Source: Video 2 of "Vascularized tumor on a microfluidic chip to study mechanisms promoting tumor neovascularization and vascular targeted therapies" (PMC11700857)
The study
The authors co-culture human umbilical vein endothelial cells with spheroids of patient-derived metastatic renal cell carcinoma in a collagen gel on a perfused microfluidic chip, and use it to study tumor-associated vessel formation and vessel-targeted drugs. The gel is crossed by two parallel channels (100 µm diameter), both seeded with endothelial cells and perfused with medium.

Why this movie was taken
It is part of a perfusion test at day 15 of co-culture. Fluorescent beads 10 µm across, chosen to match the size of immune cells, were injected into the lower channel. Endothelial cells carry red fluorescent protein (red); beads are green. This is a single-panel spinning-disc confocal view of the red and green channels only; the tumor spheroid is unlabelled and there is no white-light image to show it. Whether the endothelial cells are wild type or PSMA-overexpressing is not stated for this movie. No clock or scale bar is visible in the frames supplied; frame interval and flow direction in the view are not given.

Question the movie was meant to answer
Where do the beads go after injection, and how do they move relative to the endothelial cells?

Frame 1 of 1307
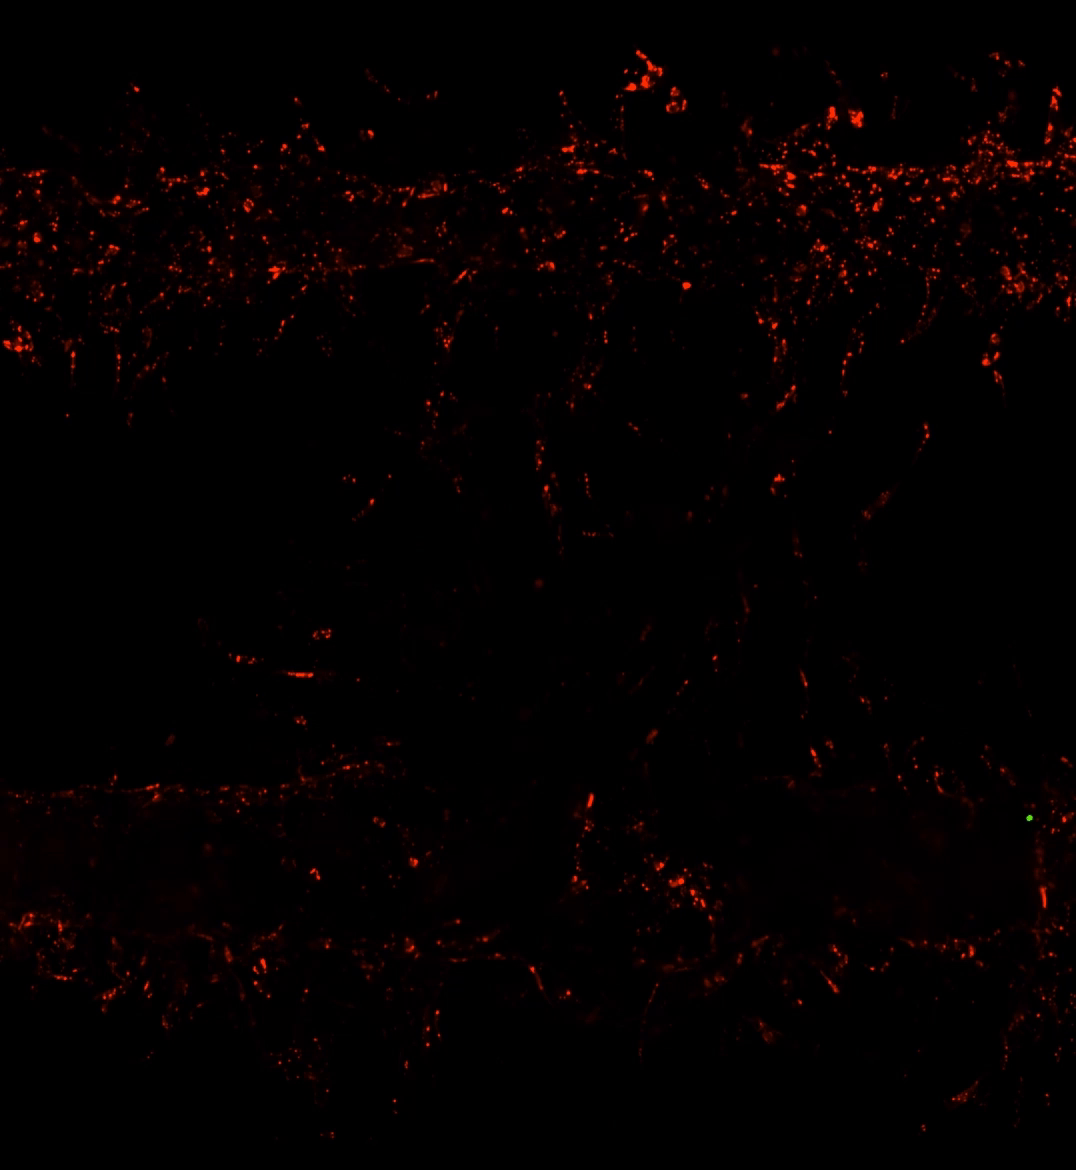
Human umbilical vein endothelial cells have built two parent vessels in this chip by lining the parallel channels through the collagen. From these walls, cells can invade the gel as sprouts, probably drawn by angiogenic factors such as VEGF, which renal carcinomas commonly secrete. If sprouts hollow out and join, they could carry flow between the channels and through the tumor region. The 10 µm beads test this: like immune cells in size but passive, they can go only where a lumen is open, wide enough and perfused.

At day 15 the upper channel carries a dense endothelial layer, and chains of RFP-positive cells extend from it toward the tumor, which is unlabelled here. The white-light companion movie of this same field shows a spheroid about 1 mm across, filling much of the gel between the channels and overlapping the middle of the lower channel. The lower channel's lining therefore looks interrupted, and its endothelial cells cluster midway, where tumor and vessel coincide. RFP is punctate, probably because it collects in intracellular compartments, so gaps in signal need not be gaps in endothelium.

One bead is present, near the gel-facing wall of the lower channel beside a line of endothelial cells. Whether it is flowing or lodged, and whether any sprout is perfused, cannot yet be judged.

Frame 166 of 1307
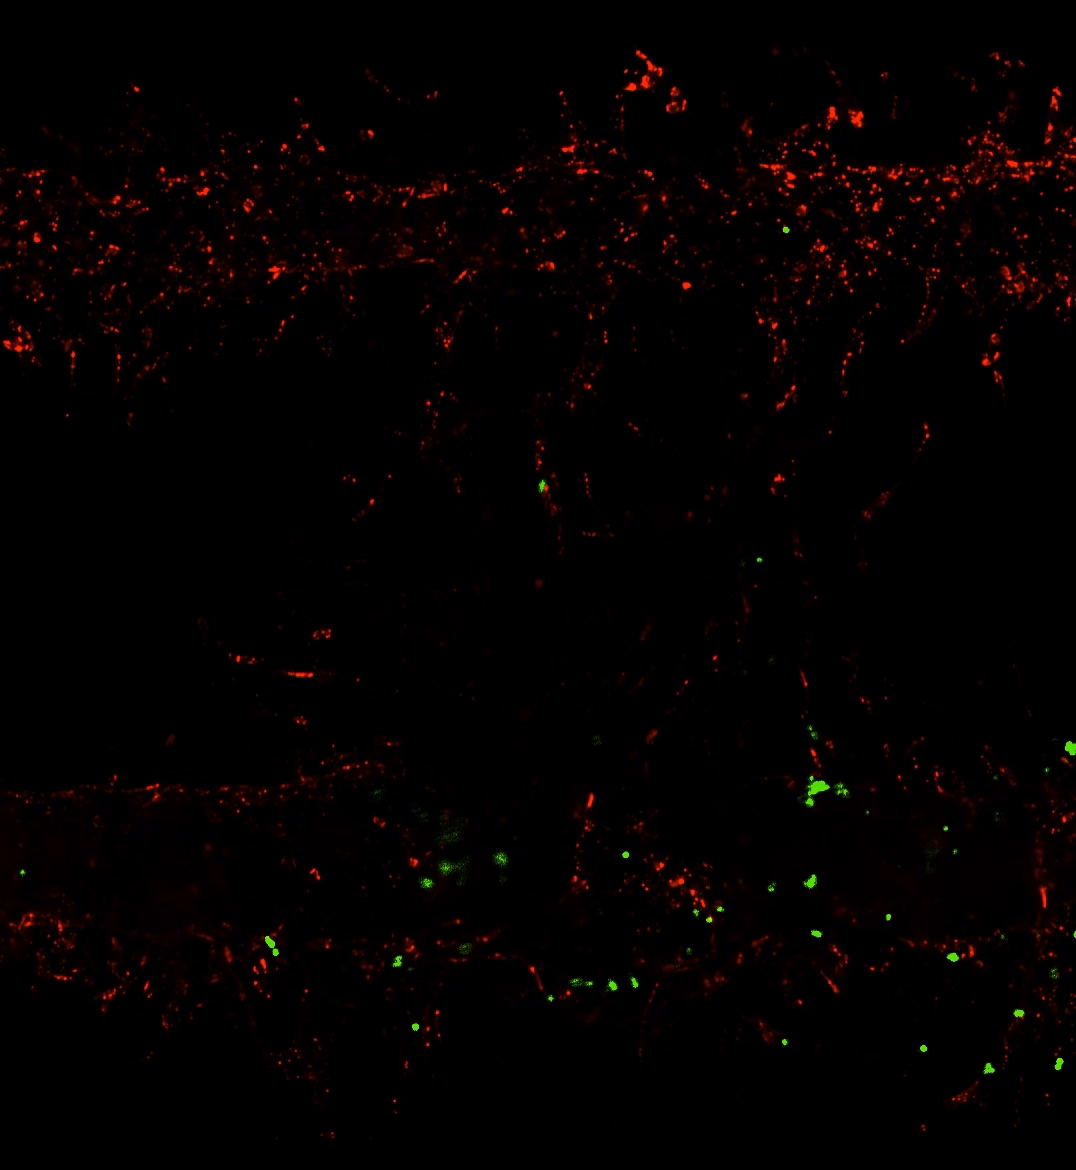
Flow is carrying beads out of the lower channel into narrow side paths, so at least some sprouts have probably hollowed out. The lone bead seen earlier was moving, since it has gone. Beads now lie on both sides of the midway endothelial cluster, which argues against a complete block where the tumor overlaps the channel.

On the gel-facing wall, beads gather at the foot of one endothelial chain, close to the tumor's edge. A few fainter ones sit along the chain, while clumps pile up at its base, as expected if flow enters a branch too narrow for aggregates. Two single beads lodge early within the tumor's outline, one of them near its upper margin beside an endothelial chain. Both arrive by about frame 20, long before any bead shows in the upper channel, so they probably came from the lower channel through or along the tumor. The first upper-channel bead appears only at the end, at the sprout-foot end of the view and then further along, so it probably entered from outside the view.

Several beads persist beyond the lower channel's outer wall, probably in blind or narrowing sprouts. The RFP pattern does not change or even bleach, so it is probably one reference image and cannot report remodelling.

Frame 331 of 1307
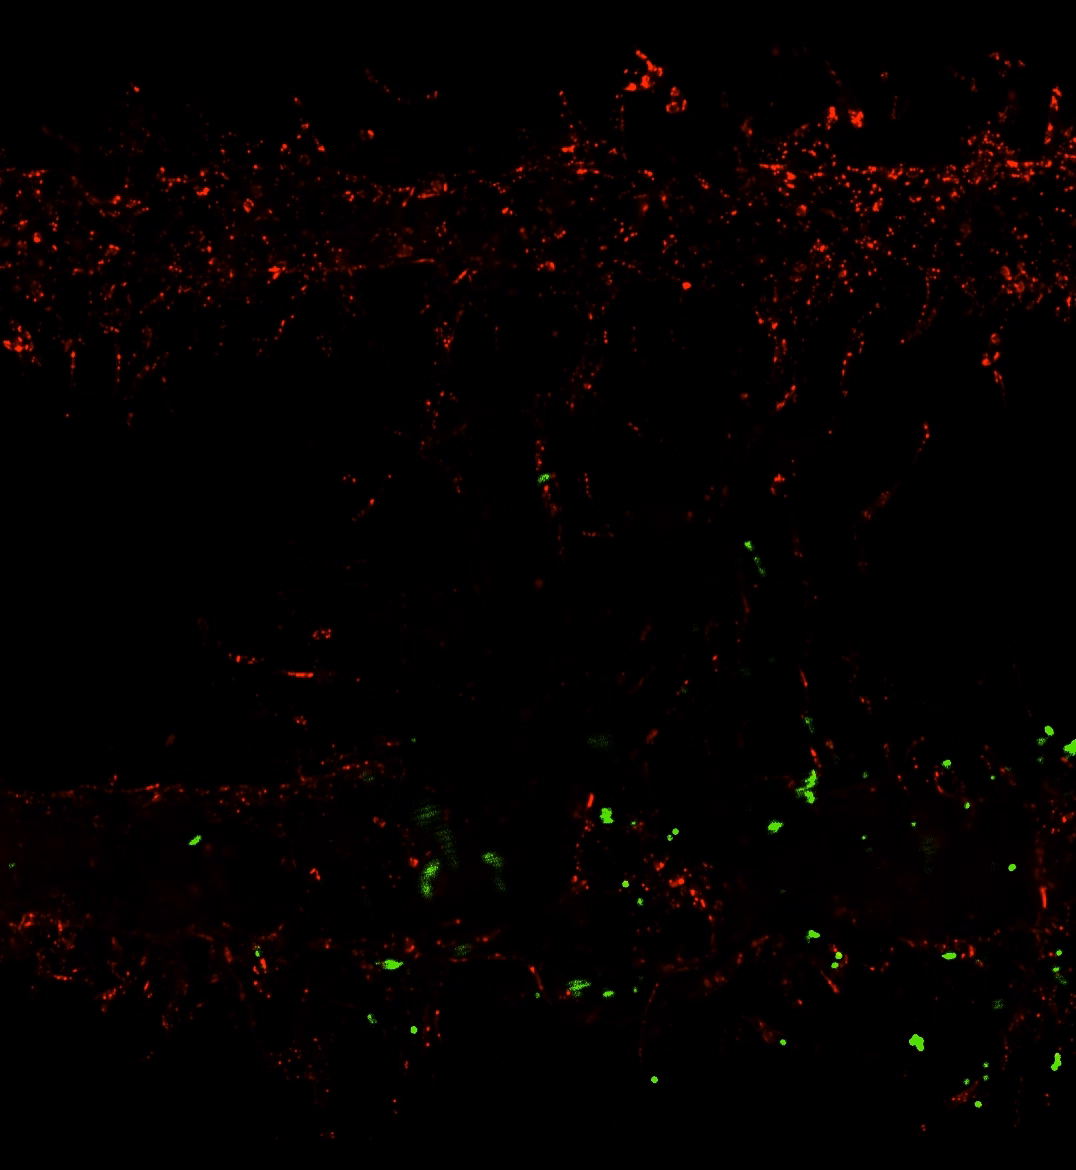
The vessel network is now sorting beads by how open each path is. The lower channel is a through-route: free beads turn over there, arriving in waves, with few around the endothelial cluster partway through this interval and more now. Large clumps also appear on either side of that cluster and leave, strengthening the case that the tumor only partly obstructs flow there.

The sprout foot on the gel-facing wall acts as a trap, where the pile persists but keeps changing shape and looks smaller than before. Beads there are probably rocked by flow they cannot follow into a narrower lumen. Further from the channel, at the tumor's edge, a bead that had barely moved is now one of a short file beside a thin endothelial strand, as expected in a tube about one bead wide.

Beyond the outer wall, a clump has lodged where a single bead lay, while some beads that looked stalled have left, so some arrests are reversible. The upper channel's bead runs along the lumen away from the sprout-foot side, slowing as it goes, and leaves the view about 30 frames after it appeared. This shows open flow there, but it came from the edge of the view, so a crossing remains unproven.

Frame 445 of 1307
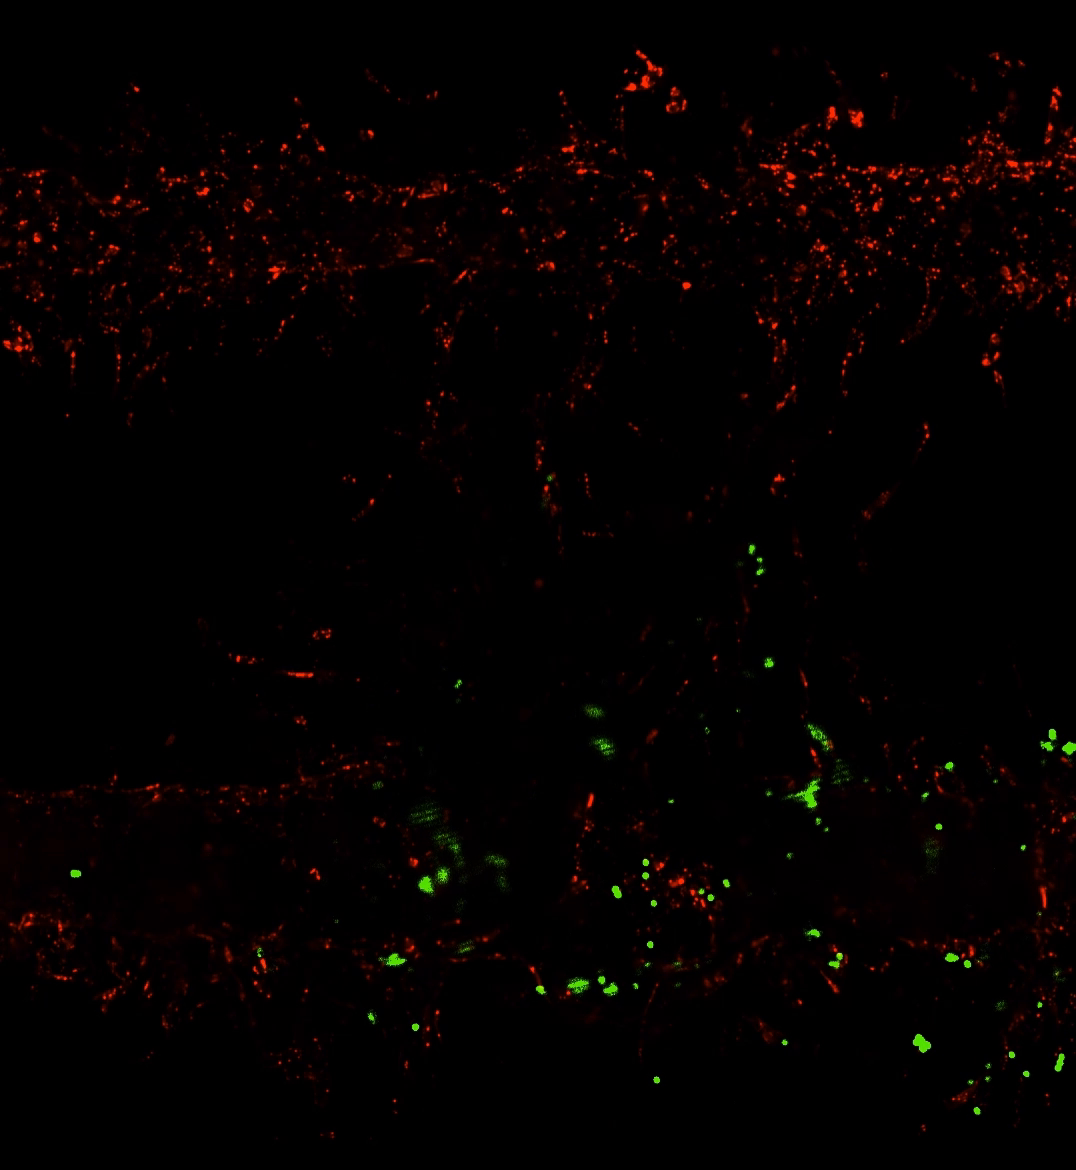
Flow in the upper channel runs in one main direction but briefly backs up. Three beads pass here; each comes in at the sprout-foot end of the view and travels toward the opposite end, so they probably entered upstream rather than through the visible sprouts. The last slows to a stop at about frames 418–421, moves back roughly 90 µm, then resumes and leaves. Lodged deposits shift at about the same moment, as expected from a pressure pulse felt across the network.

At the tumor's edge, a new bead has held its place between the sprout foot and the short file beside a thin endothelial strand, and the file itself persists. A blurred pair, probably at another depth, has lodged within the tumor's outline, while other beads and a clump appear nearby only fleetingly. Some branches therefore probably carry flow while others catch beads where they narrow.

The sprout-foot pile persists and now reaches further along its chain, so its apparent shrinkage was not clearance. A blurred deposit downstream of the midway endothelial cluster also fluctuates but stays, marking another retention site. Free beads still arrive in waves, many singly around that cluster now.

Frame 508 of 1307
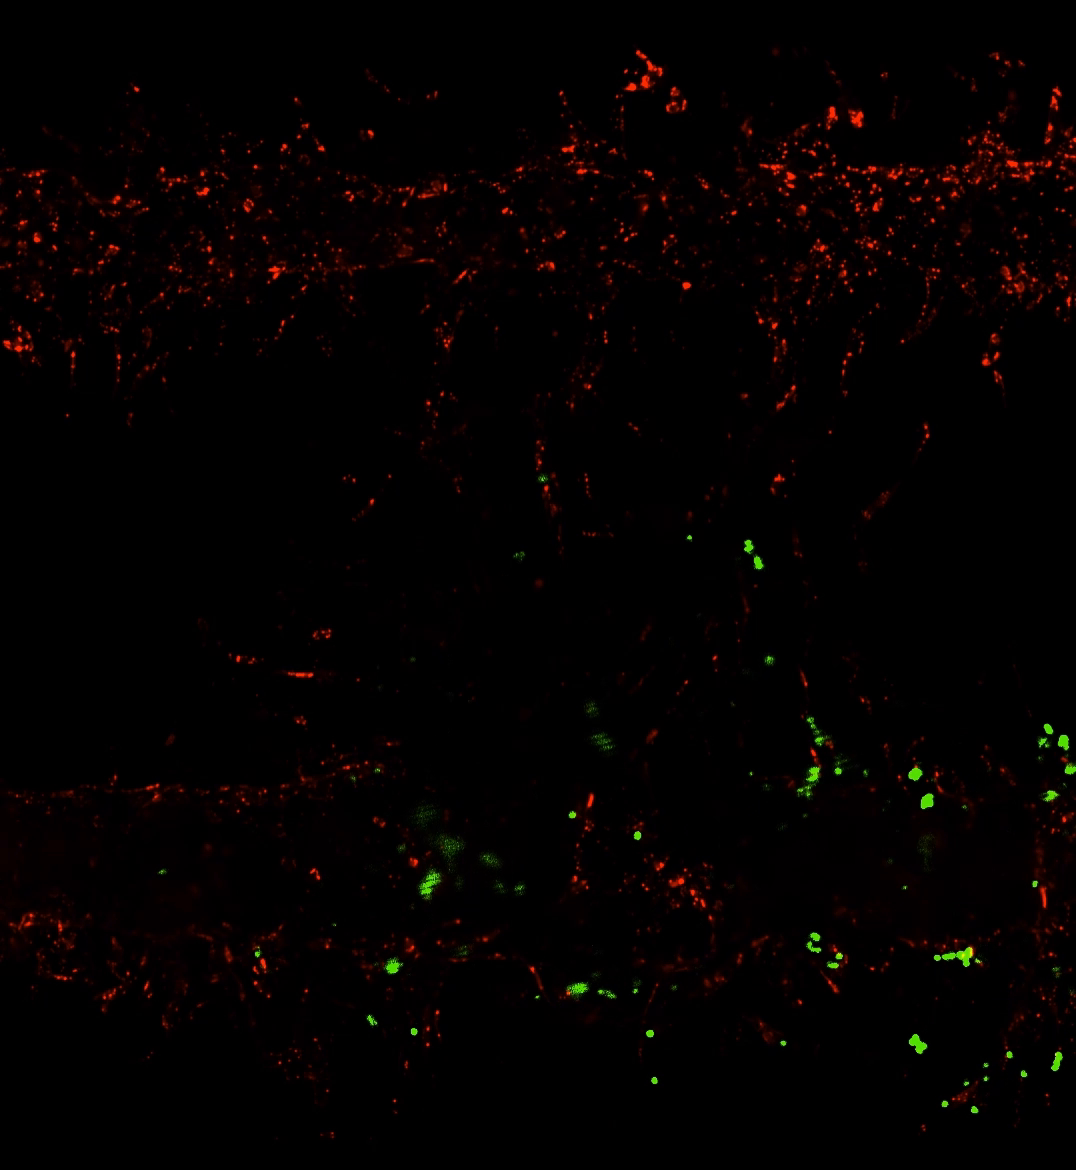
Flow through the lower channel now shows a likely direction, and the traps have been disturbed together. What looks like a single tumbling clump travels from beyond the sprout foot, past it and on toward the midway endothelial cluster in roughly even steps. It bypasses the loaded branch, as expected if most flow stays in the wide parent vessel and little is drawn into the clogged sprout. The wave of single beads around the cluster has also cleared.

A bead within the tumor's outline, outside the channel's course, glides steadily toward the lower channel, covering about 50 µm in some 25 frames. So slow and smooth a path suggests a weakly perfused vessel in or on the tumor.

The retention sites hold nearly steady for most of the interval, then change almost together at the end. The sprout-foot pile breaks up and shrinks, the file at the tumor's edge regroups into two tighter clumps, and the few beads at the outer wall become a row. Such synchrony across separate branches suggests another pulse in pressure, like the one that briefly reversed the upper channel; no bead is there now to confirm it. The RFP pattern is fixed, so vessel remodelling cannot be assessed.

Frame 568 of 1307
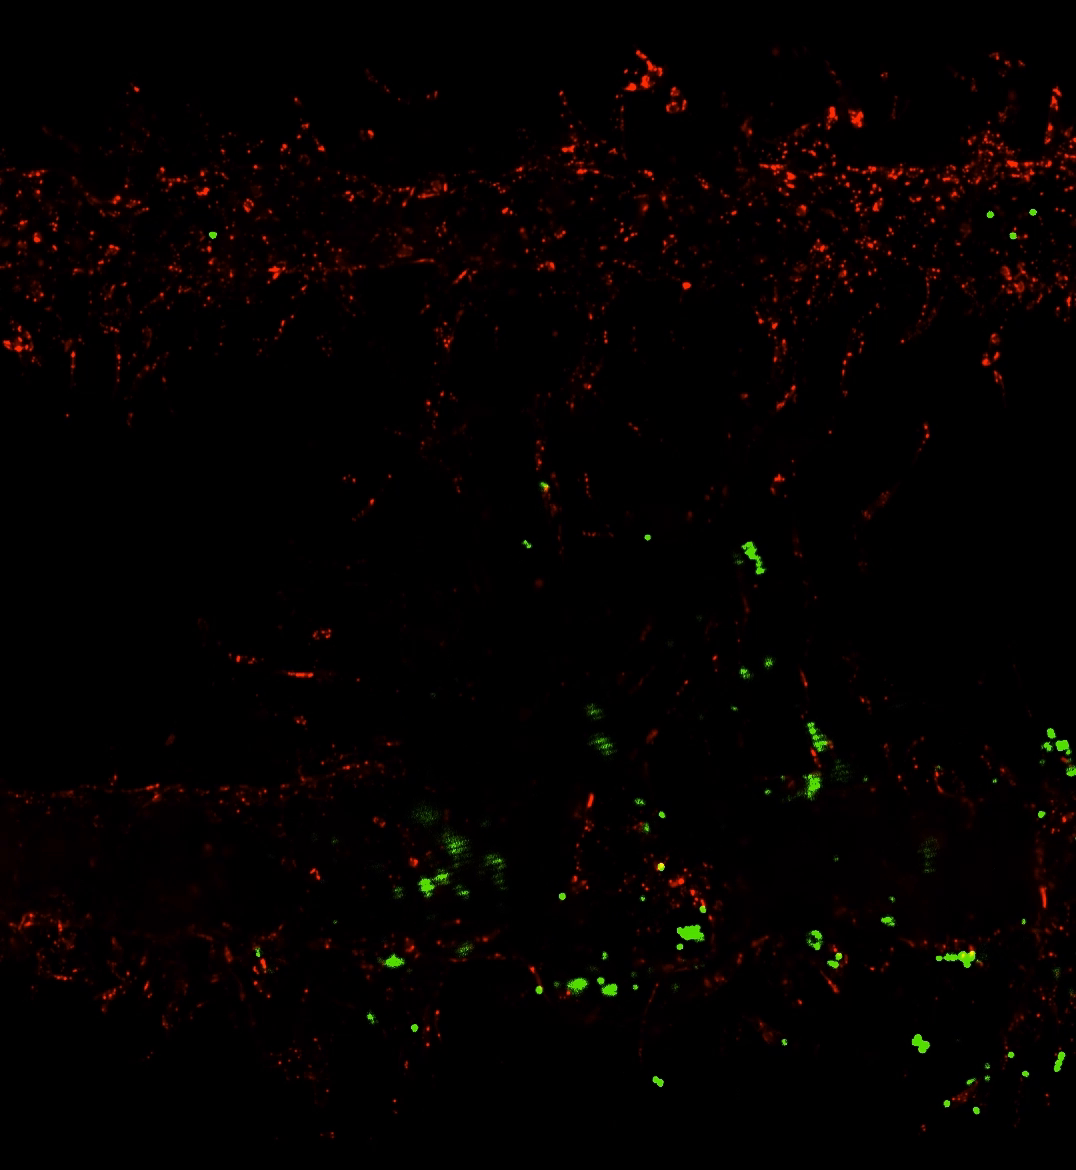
Beads now run through the upper channel as a wave that pauses and partly reverses. It appears empty through the first half of the interval, then beads enter one after another at the sprout-foot end and travel toward the opposite end, so the visible sprouts need not supply them. At about frames 547–553 the wave checks. The two beads nearer the inlet move back while the two further along still creep forward, so they drift apart. Fluid probably enters the channel between them through sprouts or the wall, although flexing of soft walls could look the same.

Meanwhile the narrow branches keep catching beads. The two tight clumps at the tumor's edge gain beads and become nearly continuous, and a second bead lodges beside the lone one below them. The sprout-foot pile becomes more compact as beads thicken along its chain, so the earlier break-up did not clear it. This branch probably still draws some fluid, because a completely plugged tube would attract few new beads.

In the lower channel, another large clump moves toward the midway endothelial cluster, supporting the proposed flow direction, while the wall traps mostly hold.

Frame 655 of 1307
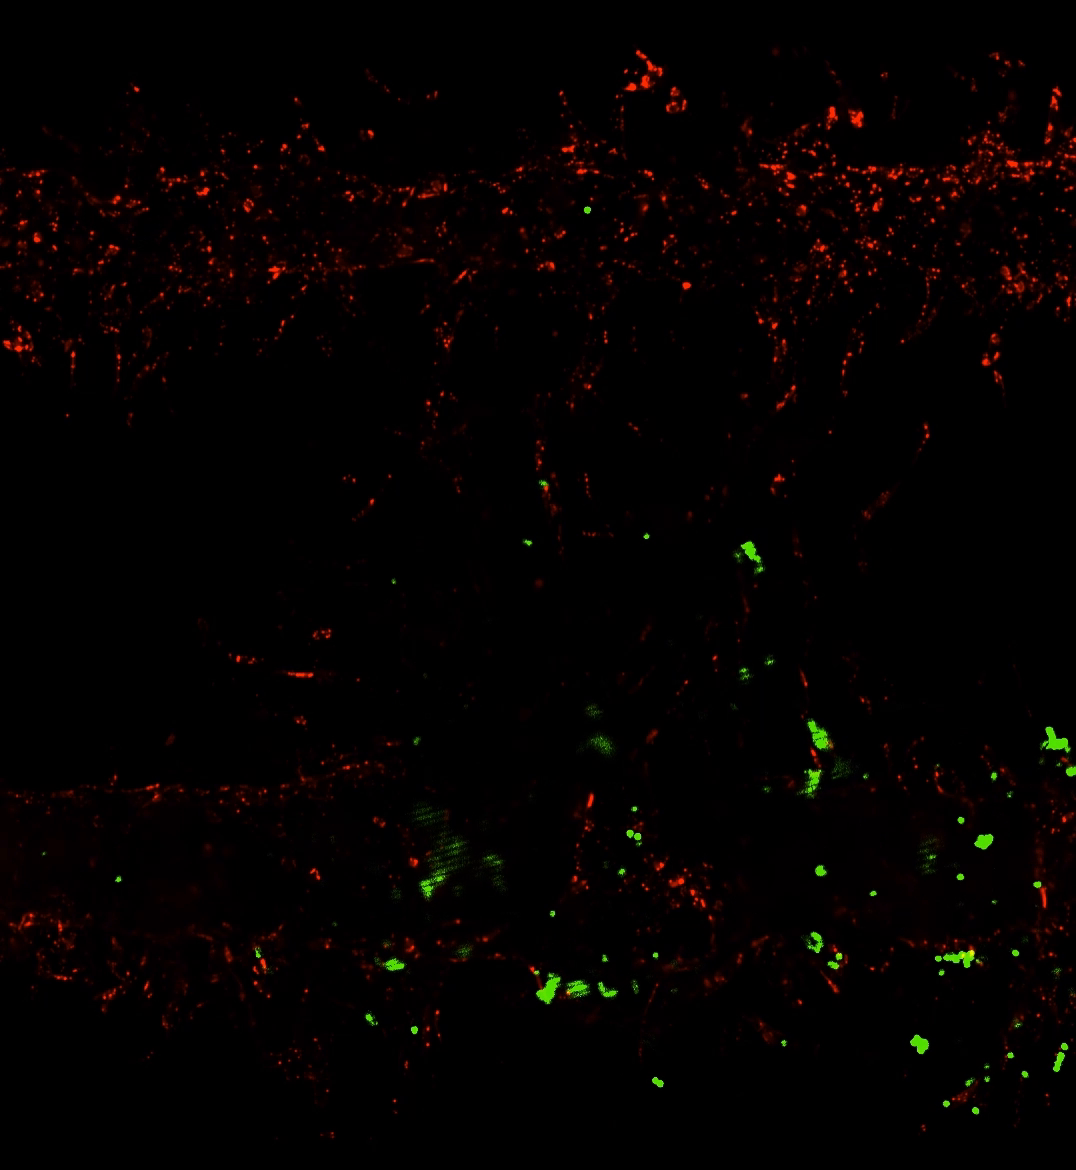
Flow in the upper channel keeps its direction but surges and backs up. A trio of beads at one end of the visible channel was followed by a similarly spaced trio further along, heading the same way as the lower channel's clumps, so the beads probably entered upstream, outside this view. Near frame 580 all four visible beads shift back together by about 80 µm before going on, and smaller groups do the same near frames 622 and 655. The wave then thins to one or two beads per frame, leaving none lodged, so this lumen stays open and lightly loaded.

The large clump beside the midway endothelial cluster left early, and the row of clumps on the outer wall just past it then gained mass, probably by catching passing aggregates. Single beads still appear beyond the cluster, so the channel remains passable.

Within the tumor's outline, one bead appeared briefly between the lodged pair and the deeper clump, suggesting that this narrow path still carries some flow. The sprout-foot pile persists.

